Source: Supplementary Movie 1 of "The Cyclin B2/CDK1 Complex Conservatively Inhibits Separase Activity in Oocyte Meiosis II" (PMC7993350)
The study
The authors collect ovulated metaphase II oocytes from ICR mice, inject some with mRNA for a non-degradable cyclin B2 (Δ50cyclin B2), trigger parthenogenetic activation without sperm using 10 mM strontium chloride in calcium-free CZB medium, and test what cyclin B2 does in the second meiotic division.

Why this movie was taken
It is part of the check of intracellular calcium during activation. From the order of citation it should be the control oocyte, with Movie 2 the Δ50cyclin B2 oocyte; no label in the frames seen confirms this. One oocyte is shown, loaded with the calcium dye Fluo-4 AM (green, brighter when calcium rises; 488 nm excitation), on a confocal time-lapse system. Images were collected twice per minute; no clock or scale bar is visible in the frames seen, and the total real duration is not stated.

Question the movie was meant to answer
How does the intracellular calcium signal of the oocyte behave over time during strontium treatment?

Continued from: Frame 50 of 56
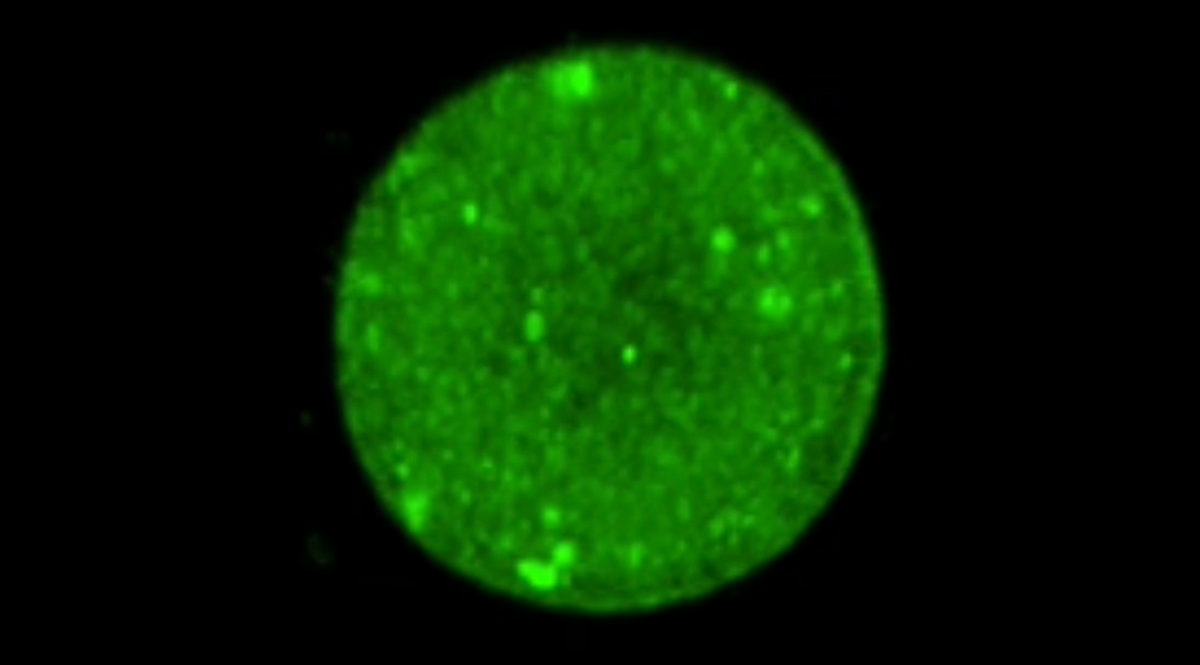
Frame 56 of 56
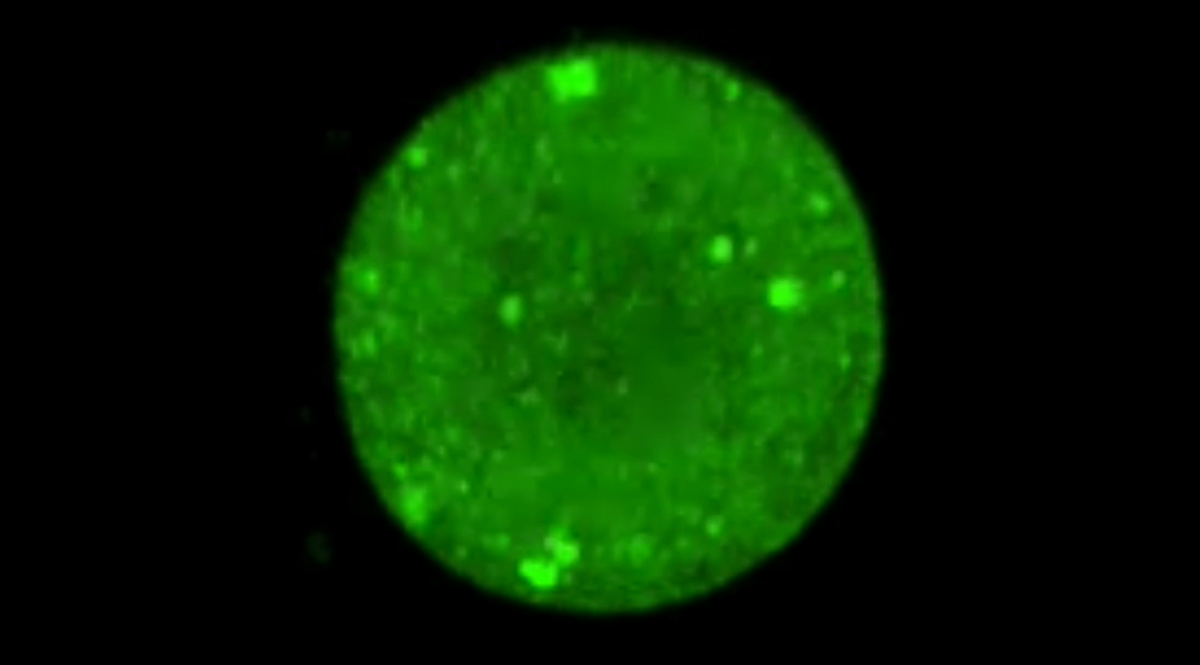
The egg holds a raised, nearly flat calcium signal to the end of the movie. Cytosolic Fluo-4 wavers by only about 1%, at roughly twice its level in the first minutes, and no fourth step appears in the sampled frames. The third rise has therefore not recovered further. Three small cell-wide rises with partial recovery, on a climbing baseline, are best read as probable repeated release in a strontium-loaded egg, but strontium on the dye could account for much of the lasting elevation. In other work, mouse eggs in strontium usually oscillate, though a minority show a sustained rise instead (PMC7846092); this egg shows features of both. The small displayed amplitude may be a real weak response, or a result of the dye and display.

The organelles keep rearranging independently. The small central spot fades, another inside the egg vanishes, and a third shifts about 4 µm, assuming a typical diameter, mostly in one step. A spot nearer the cortex becomes brighter and more compact over several frames, probably as a dye-filled vesicle enters focus or neighbours cluster. No polar body is evident, so meiotic exit is not shown, though the spindle is unlabelled.

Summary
A metaphase II mouse egg normally holds its arrest until calcium leaves the endoplasmic reticulum through IP3 receptors and, through CaMKII, destroys Emi2. Strontium without sperm is known to trigger repeated release. In this egg, cytosolic Fluo-4 first creeps up evenly, by about a quarter to frame 20. It then rises in three abrupt, cell-wide steps starting at frames 21, 31 and 41. The rises measure about 47%, 25% and 20–25%, and each is followed by a slow, partial decline. The highest level comes at frame 44, and the signal is flat from about frame 50 to 56 at roughly twice the starting brightness. Clear images at frames 20, 25, 30, 35, 40, 45 and 50 show the same rises and falls, so compression did not create them. If each frame is one acquisition, the steps are about five minutes apart in a 28-minute movie, but repeated frames make those times uncertain. No wave is visible. Bright spots, probably dye-filled organelles, move and change independently. No polar body is evident by the end.

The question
The movie answers partly. Fluo-4 shows three small rises with incomplete recovery on a climbing baseline, which probably report repeated calcium release in strontium. Faint debris outside the egg does not brighten with the steps and the outline hardly changes, which argues against gain or focus. The brightest cortical spot is a poor control because it is nearly saturated. Strontium bound to the dye or continuing dye cleavage could explain much of the lasting elevation. In the companion movie, probably the cyclin B2 egg, the cytosol brightens twice by about a fifth and returns to or slightly below its prior level each time. Both eggs therefore show cell-wide rises of similar displayed size, but one unlabelled egg of each kind cannot establish a difference. Brief transients could fall between exposures, and compression prevents measurement of the true size. Without a strontium-addition time, identifying label or untreated egg, the movie cannot show that strontium caused the rises.

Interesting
First, the rises recover incompletely and stack into a staircase. Strontium loading, or weak clearance by SERCA and plasma-membrane pumps, could produce this. In other work most mouse eggs in strontium oscillate and a minority show a sustained rise (PMC7846092). I am confident of the displayed staircase, fairly confident that it reflects release, and unsure why the baseline climbs. Ratiometric Fura-2 imaging every few seconds, with strontium washout and untreated eggs, would test it.

Second, the bright spots persist while moving, fading or brightening independently; by frame 56 one nearer the cortex has become conspicuous. They are probably compartmentalised dye carried by cytoplasmic flow or actin. I am moderately confident. Injected dextran-linked dye, organelle markers and cytochalasin would separate dye trapping from calcium stores and test transport.

Third, part of the central cytoplasm stays dimmer than the periphery as overall signal rises. Organelles may exclude dye there, or calcium or optical collection may differ. The pattern is visible but its cause is uncertain. A calcium-insensitive dye, endoplasmic reticulum and mitochondrial labels, and z-stacks would distinguish these.

